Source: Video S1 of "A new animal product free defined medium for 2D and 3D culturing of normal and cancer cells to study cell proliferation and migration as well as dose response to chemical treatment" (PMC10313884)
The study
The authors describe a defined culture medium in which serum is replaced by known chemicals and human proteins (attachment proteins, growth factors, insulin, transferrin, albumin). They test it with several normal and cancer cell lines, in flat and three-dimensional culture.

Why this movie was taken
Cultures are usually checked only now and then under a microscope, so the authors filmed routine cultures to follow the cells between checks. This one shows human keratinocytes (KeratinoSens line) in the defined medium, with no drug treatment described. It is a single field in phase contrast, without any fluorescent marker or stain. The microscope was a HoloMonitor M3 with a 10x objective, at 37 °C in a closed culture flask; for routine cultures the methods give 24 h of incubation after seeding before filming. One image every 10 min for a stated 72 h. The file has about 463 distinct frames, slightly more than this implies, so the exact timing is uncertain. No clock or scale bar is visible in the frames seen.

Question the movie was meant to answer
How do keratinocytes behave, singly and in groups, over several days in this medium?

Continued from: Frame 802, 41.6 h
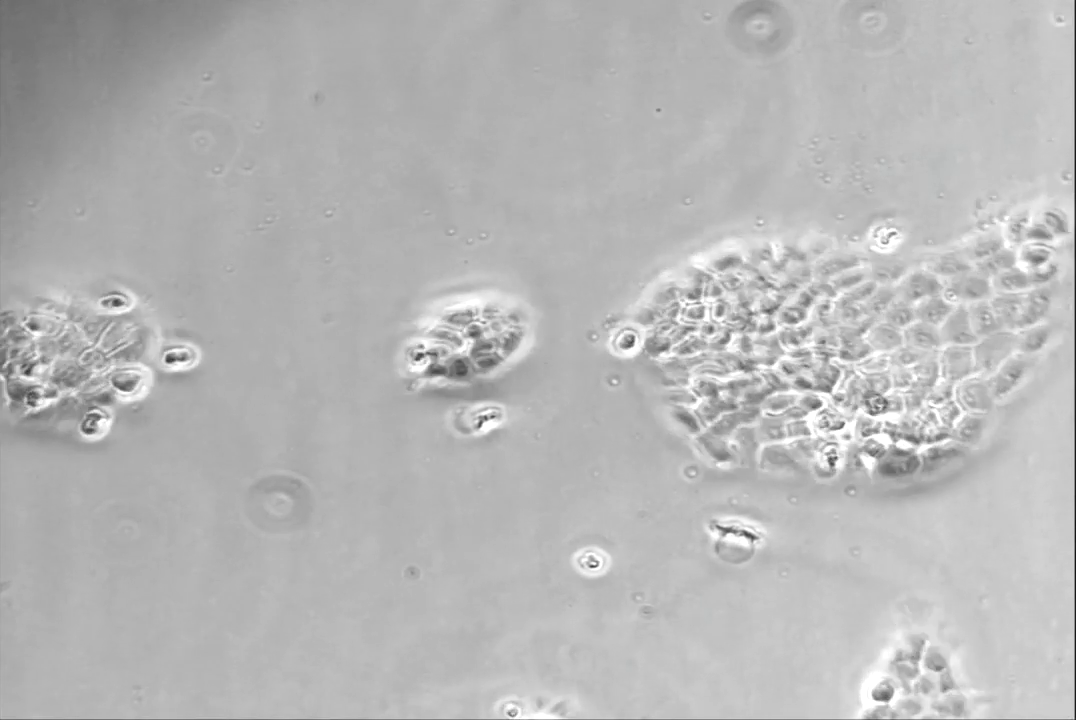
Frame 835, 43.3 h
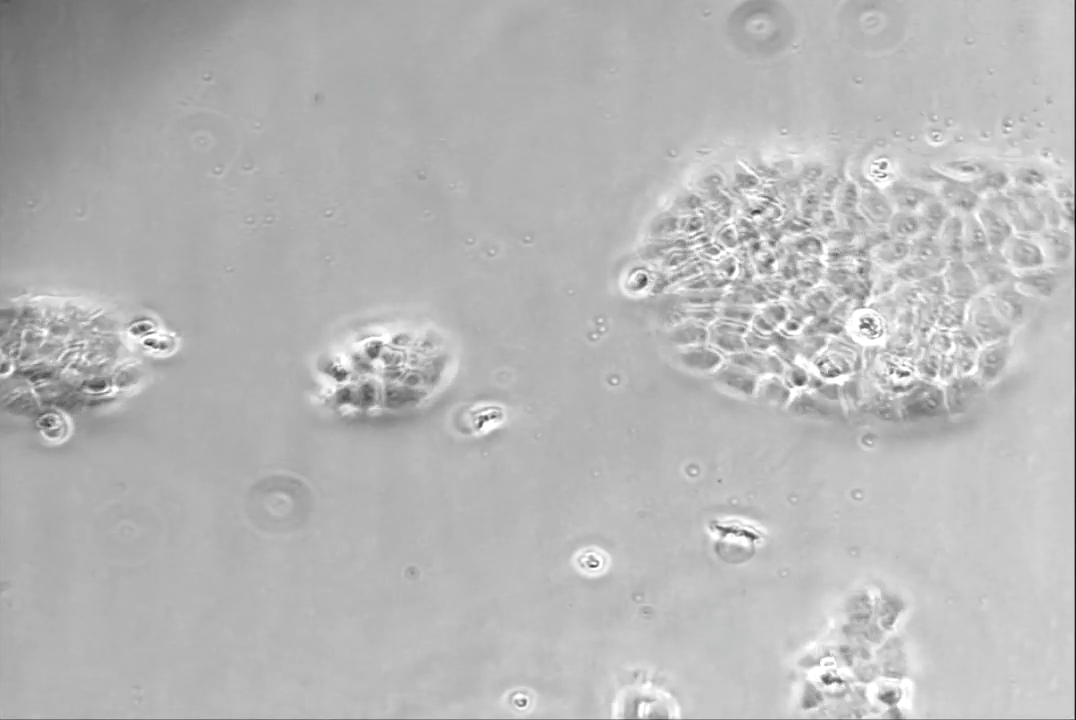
The large epithelium has turned: it now migrates upward as a unit, roughly two cell widths, while the isolated cells below stay fixed. Its upper concavity fills as it advances. From 41.9 to 43.0 h its lower-right border becomes concave and stretched toward the right field edge, then fills out by 43.3 h, so the easing of tension I inferred did not last; the right-hand group was probably still pulling.

Granular cells near the lower margin gather by 42.2 h, then separate. One becomes strongly rounded with a bright halo while neighbours form a continuous sheet around it, which favours apical extrusion of a dying cell, though mitosis is not excluded. The granular cell at the upper margin travels with the front and is flush with it by 43.3 h, so it is not lost yet. The left-tip cell is also carried along, implying attachment.

The upper island crawls about three cell widths farther left and downward. The left island retreats and compacts, two of its rounded cells pairing, while the lower island readvances. A spindle-shaped cell or small group enters below, becomes triangular, then retracts.

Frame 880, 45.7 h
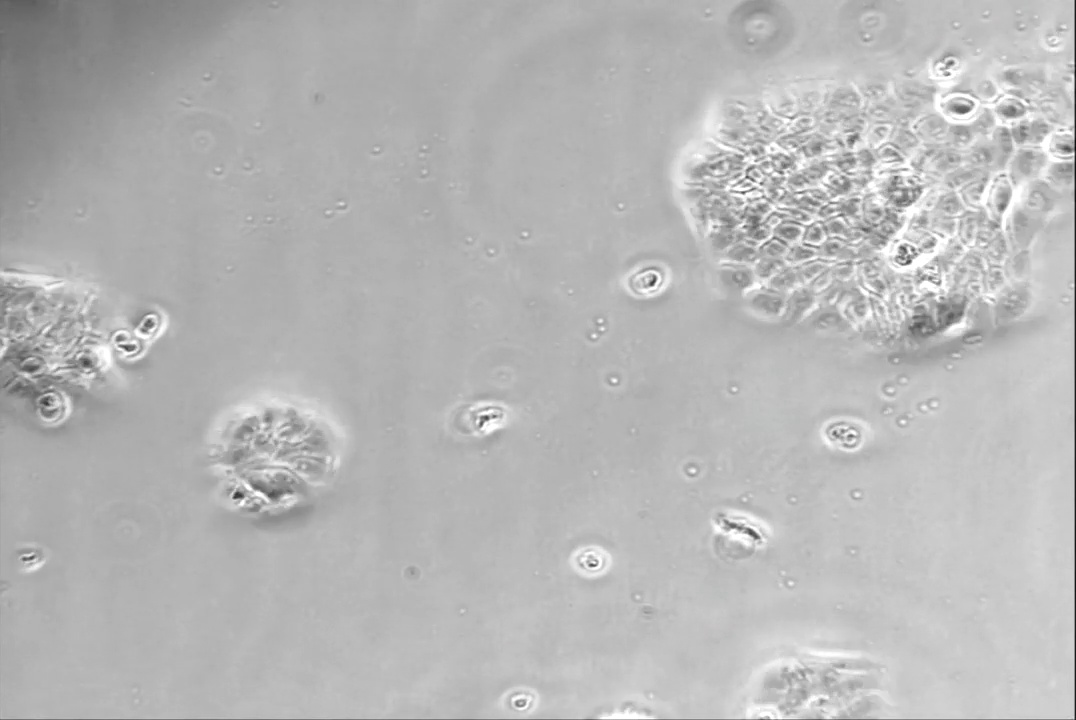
The large epithelium keeps migrating upward and now also rightward, roughly two cell widths, shedding weakly held cells as it goes. A granular body appears just below its lower margin by 43.7 h and stays there, about when one of the granular cells near that margin is lost from view, so this is probably a dying cell released at the rear. The left-tip cell stops by 44.9 h while the margin pulls away, so the attachment I inferred was only temporary.

The lower-right border becomes taut and bright at 44.9 h. Neighbouring cells then bunch into narrow parallel folds and a dense granular patch, probably as the rear contracts faster than cells rearrange. The haloed cell stays in the sheet and flattens somewhat without visible daughters, so its extrusion is unproven. Smooth oval cells near the upper right could be mitotic or retracting.

The small upper island thickens and compacts while crawling left and downward, then respreads into a thin disc with radially arranged cells. The left island retreats, its paired cells trailing, while the lower island tapers, withdraws and flattens.

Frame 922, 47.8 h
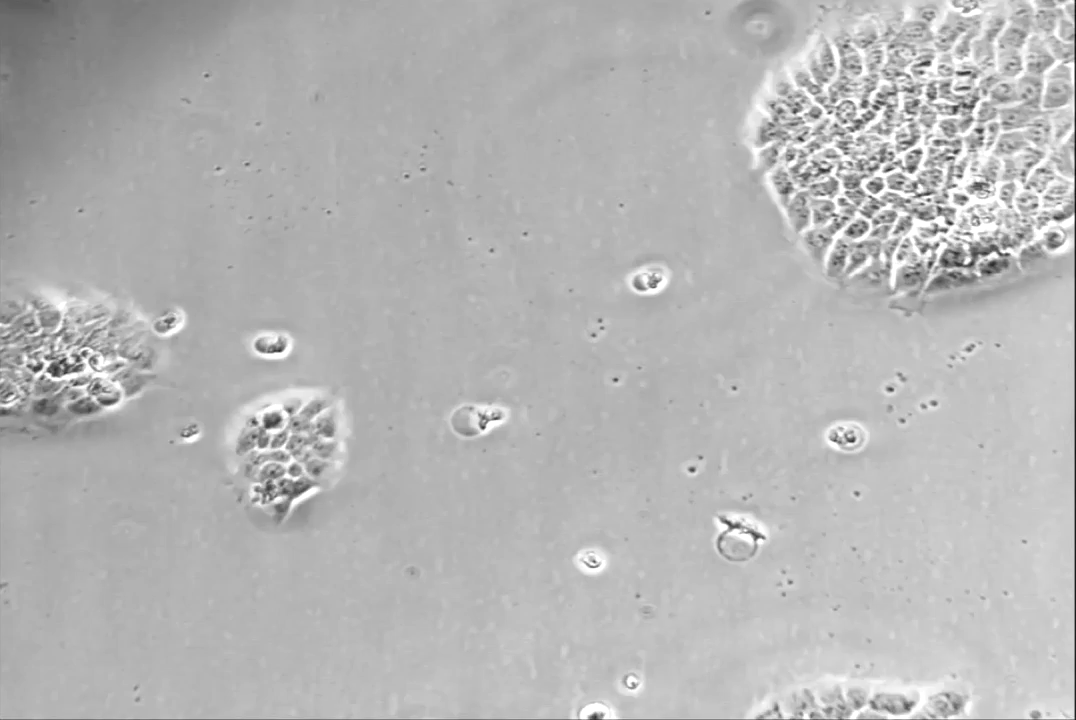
The large epithelium continues up and to the right, roughly two cell widths, mostly after 46.8 h, while fixed single cells stay behind, and it divides as it goes. One smooth oval upper cell stays round from 45.7 to 46.1 h, shows two dark daughters at 46.3 h and is flattened by 46.4 h, so this rounding was mitosis; another oval cell flattens by 45.8 h without a clear pair. Its lower-right folds loosen and a thin flap trails from the rear, probably a retracting adhesion. Bright cells bunch along the crowded-broad boundary at 46.0 h, then mostly disperse by 46.4 h, so this looks like transient compression. The sharper cobblestone borders at 47.8 h reflect refocusing, not sudden junction formation.

The left island's trailing pair separates by 46.8 h: one cell travels away, while the island respreads toward the other. After 46.4 h the small island, a small lower-left cell and one near the lower edge also move rightward. A shared cue, or flow acting on weakly attached cells, could contribute to this common direction.

Two stationary cells carry large, clear bulges, probably ballooning membranes of dying cells; refocusing makes them plainer.

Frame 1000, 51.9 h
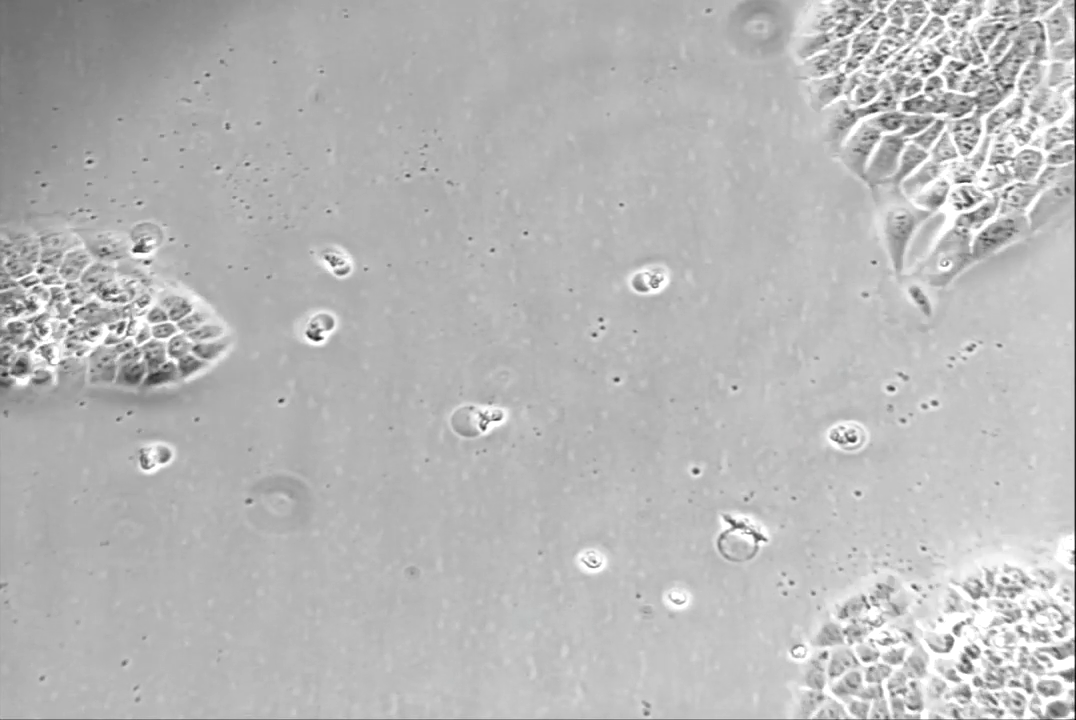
The left and small islands have fused, and loosely held cells pile up where they meet. The left island edges forward while the small island crawls up to it, and a narrow bridge links them at 49.2 h. By 49.9 h bright, rounded cells crowd the contact. Some rounded cells already sat on the left island's margin, so the collision may squeeze weak cells out of the seam or simply gather them. The small island is then drawn leftward, the notch fills by 51.2 h, and by 51.9 h one pointed sheet remains, probably through junction zipping and cortical tension. A ballooned cell stays on the upper margin; another compact cell appears below by 49.9 h and is left behind, probably shed.

The large epithelium moves up and right while its rear stays anchored. The trailing flap I called retracting instead persists, and cells behind it stretch into a tail ending in a spindle-shaped cell, so adhesion there outlasts the body's advance.

Two lower-right islands meet by about 51.2 h, though a seam remains. One round cell drifts rightward, then stops near 51.2 h, probably gaining weak attachment.

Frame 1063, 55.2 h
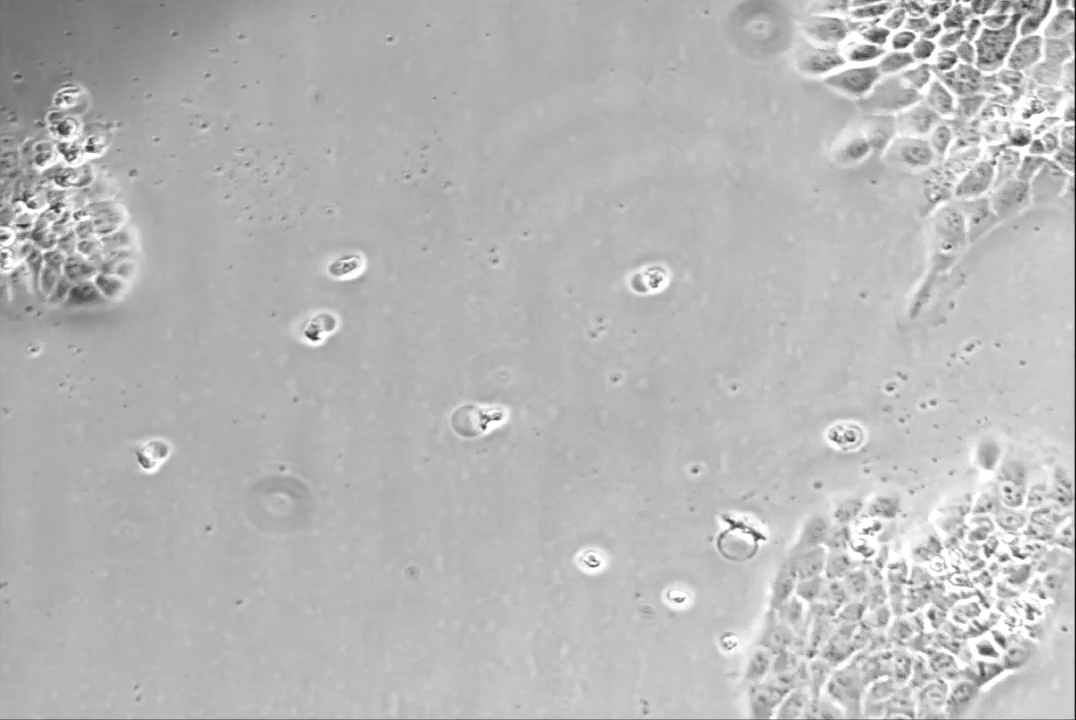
The left island has lost its polarity: it withdraws its pointed front, then moves up and left while fixed single cells stay put. The tip blunts by 53.0 h and the lower margin turns thick and bright by 53.5 h, so adhesions there probably released and the edge contracted. Rounded cells, several ballooned, pile up at its upper end, most clearly from 54.6 h. They remain attached; crowding at the advancing end or extrusion of dying cells could explain them.

In the large epithelium, a stretched cell beside the tail becomes bright and oval at 53.5 h, rounds up against the left margin by 53.6 h and shows two bodies at 53.9 h; by 54.5 h two cells share that spot. This is probably a division, with the cell letting go of the tail as it rounds, although recoil beside a neighbour could look similar. The spindle-shaped cell still anchors a thinner tail, while left-margin cells become broader and more separate.

The lower-right islands are now one sheet: the seam largely disappears by 54.6 h, though an upper notch persists. The sheet advances leftward, carrying a compact cell at its edge and exposing its taut rear, which indicates collective migration rather than spreading alone.

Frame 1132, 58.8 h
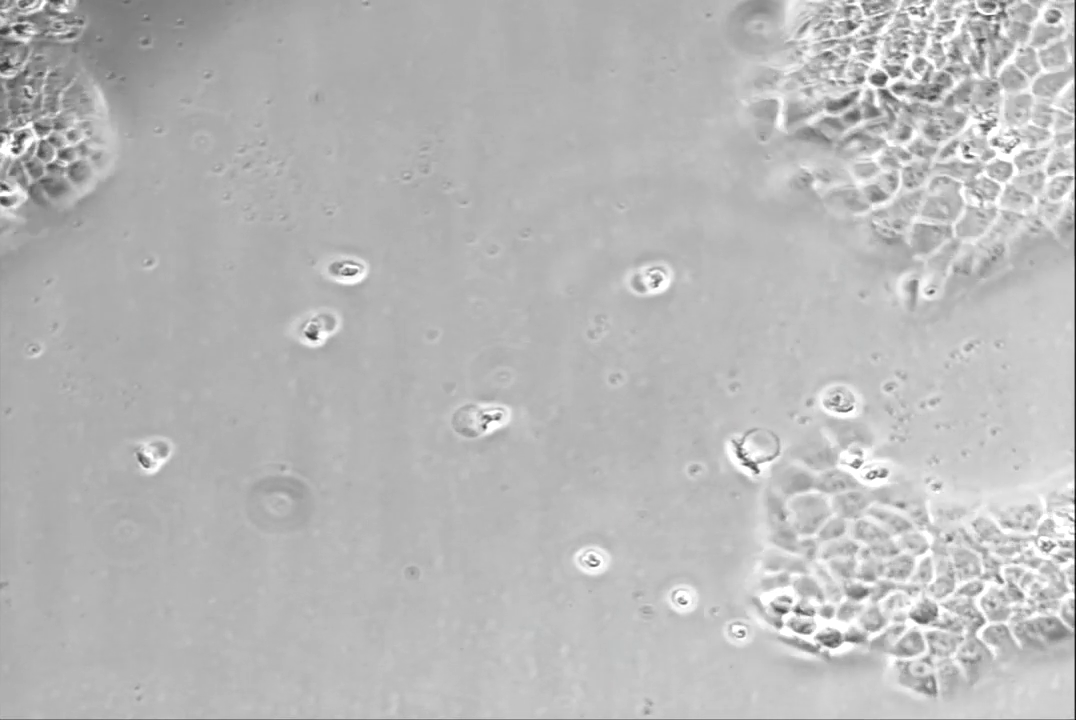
The lower-right sheet has turned upward, and weakly held cells move with its front. Its lower margin, previously out of view, rises into the field as its upper-left lobe advances. The ballooned cell stays put until 57.6 h, then swings round and shifts up beside the lobe, so it was probably pushed loose; the round cell above it is displaced too. More distant isolated cells hardly move, arguing against general flow. The right half extends sideways as the upper notch widens into a concavity.

At the sheet's lower-left corner an edge cell divides: it rounds at 56.3 h, shows two separating dark masses at 57.0 h and two daughters by 57.2 h that stay side by side. Other cells around them also turn dark and rounded from 56.7 h and persist, too many and too long for mitosis alone, so crowding or contraction probably contributes.

The large epithelium's tail gives way: by 56.4–56.9 h its spindle-shaped cell is isolated, but the sheet spreads back down and reaches it by 58.2–58.8 h. Lost cohesion can therefore be quickly regained. Its left margin also extends thin flaps. The left island keeps moving up and left behind its ballooned cells. Its lower edge brightens at 57.6 h, then flattens into a thin fringe by 58.2 h, consistent with brief contraction followed by respreading.

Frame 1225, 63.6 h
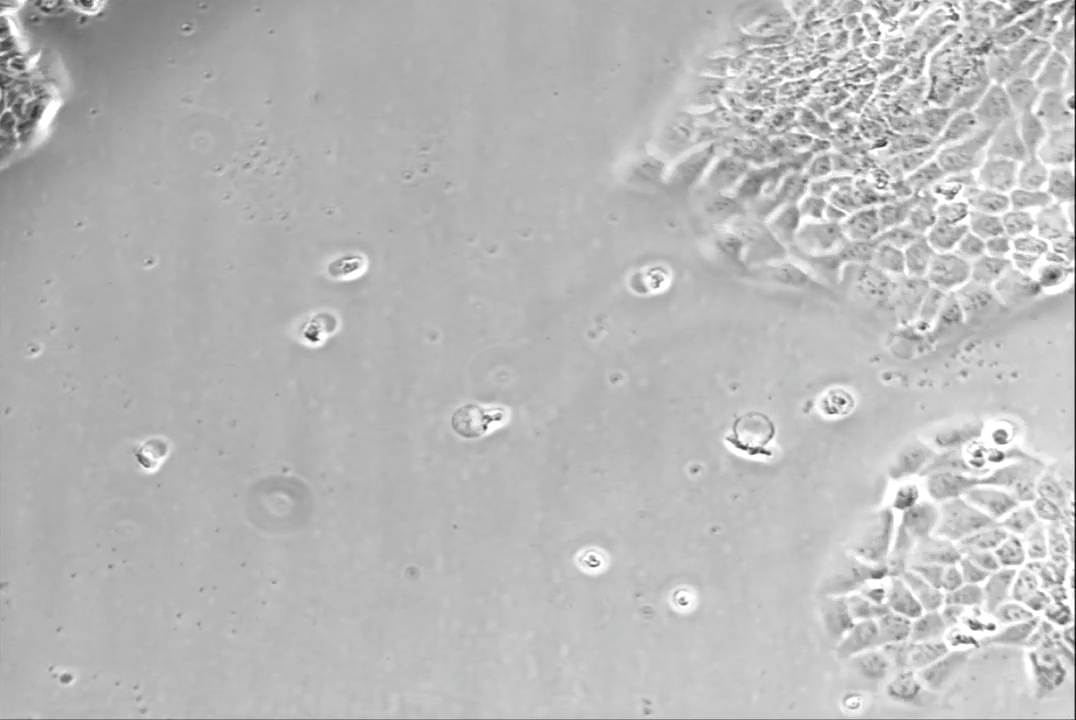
The large epithelium now advances to the left and downward, having turned its former tail into a leading point. Elongated cells converge on that point by 60.4 h and a broad lamellipodial fan opens there at 61.2 h, then turns ragged as progress slows; the left corner keeps pushing out. Bright and narrow cells bunch behind the point at 60.4–61.2 h, then mostly relax into cobblestone by 62.0 h, consistent with transient strain. Among them one dark round cell seen from 60.9 h becomes two adjacent dark bodies at 61.7 h and flattens by 61.9 h, probably a division just behind the front.

The lower-right sheet reverses. Its upper lobe touches the round cell at 59.5 h, then withdraws to the right without capturing it, so contact alone does not ensure adhesion. The sheet's left edge becomes straight and taut as it retreats, dragging a small tethered cell while neighbours stay fixed. Its rounded corner cells largely flatten by about 59.7 h, which suggests that much of their rounding was crowding or contraction; a granular cluster persists. New notches open by 63.6 h.

The left island contracts and respreads at its lower edge, then withdraws sharply after 62.8 h, probably through adhesion release.

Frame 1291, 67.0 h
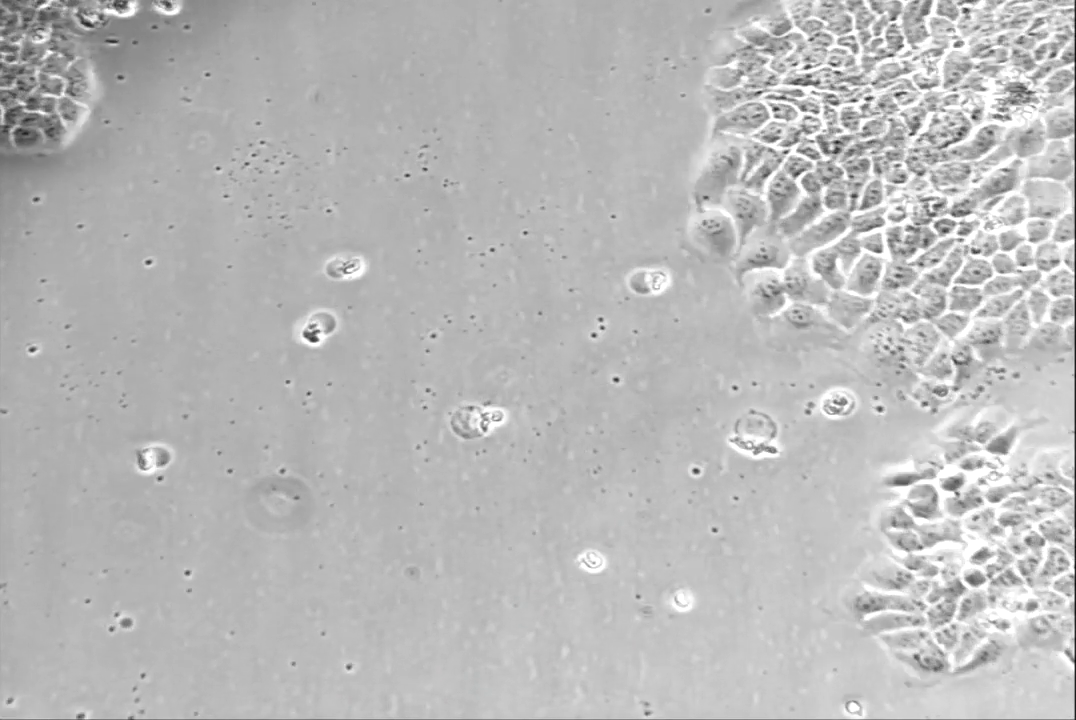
The large epithelium has switched its advance from the left front to its lower-right edge. The left point withdraws steadily, about two cell widths, leaving broad, partly separated edge cells, while the taut border facing the lower-right sheet relaxes into a fringe by 65.3 h and fills downward. Dark, rounded cells once on that border are then enclosed, so spreading neighbours probably crawled past them.

The lower-right sheet answers with protrusions at its top from 65.3 h and a broad lamella at 66.4 h, but its left and lower margins pull in and its cells crowd. The gap nearly closes, yet no junction is evident and attraction is unproven.

Within the large epithelium, an elongated granular mass rounds up behind a bright halo at 65.6 h and collapses into a flatter, radially ragged patch by 66.8 h, possibly piled-up or extruding dying cells. The left island respreads rightward, mostly by 64.7 h, so its withdrawal was temporary. Isolated cells stay fixed. The sharper borders at 67.0 h partly reflect refocusing.

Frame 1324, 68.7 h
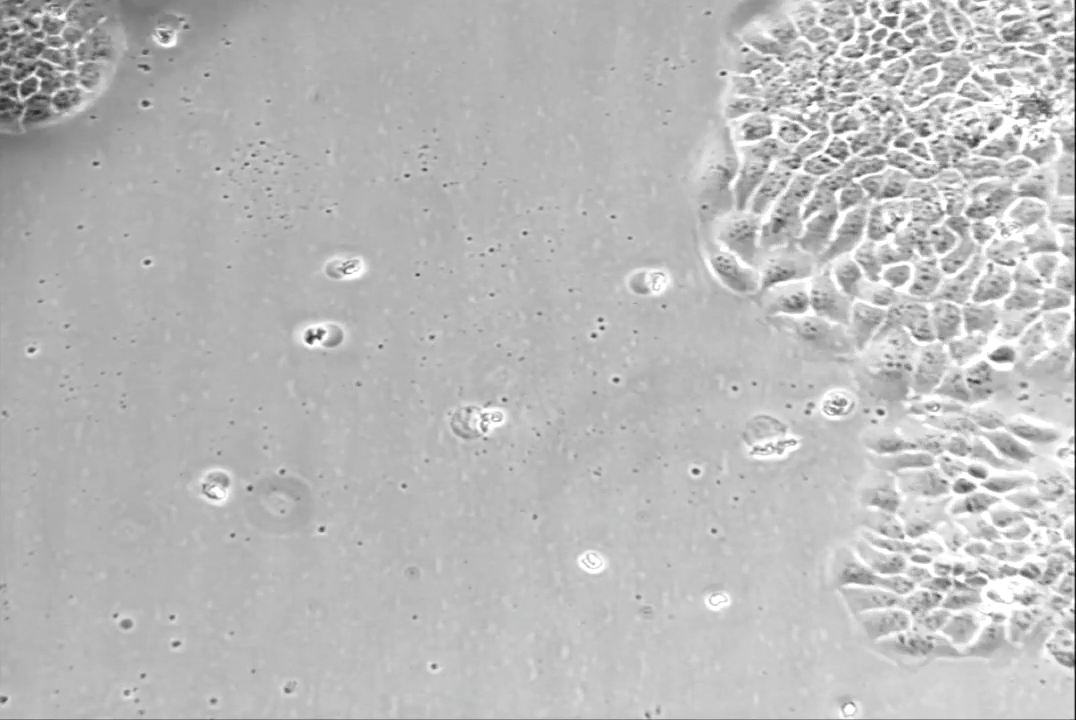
The large epithelium and the lower-right sheet have now met. A lower tip of the large sheet touches its neighbour by about 67.3 h, and by 68.7 h only a thin seam with a flattened bright body separates them, so a stable junction is still unproven. The lower sheet fills its upper notches and broadens sideways, and its upper cells lie elongated along the contact, probably as blocked forward protrusion turns into lateral spreading or compression. Its granular cluster brightens, perhaps from crowding or death.

Within the large sheet, one cell darkens and shrinks at 67.6–67.8 h while neighbours form a rosette. They close over by 68.5 h, which fits extrusion or a brief contraction. A crevice beside the left tip cell at 68.2 h also reseals.

The left island moves up and right behind a smooth thin fringe. Several weakly held isolated cells jump rightward together by 67.3 h, then slow or stop while others stay fixed, which favours brief flow over crawling.

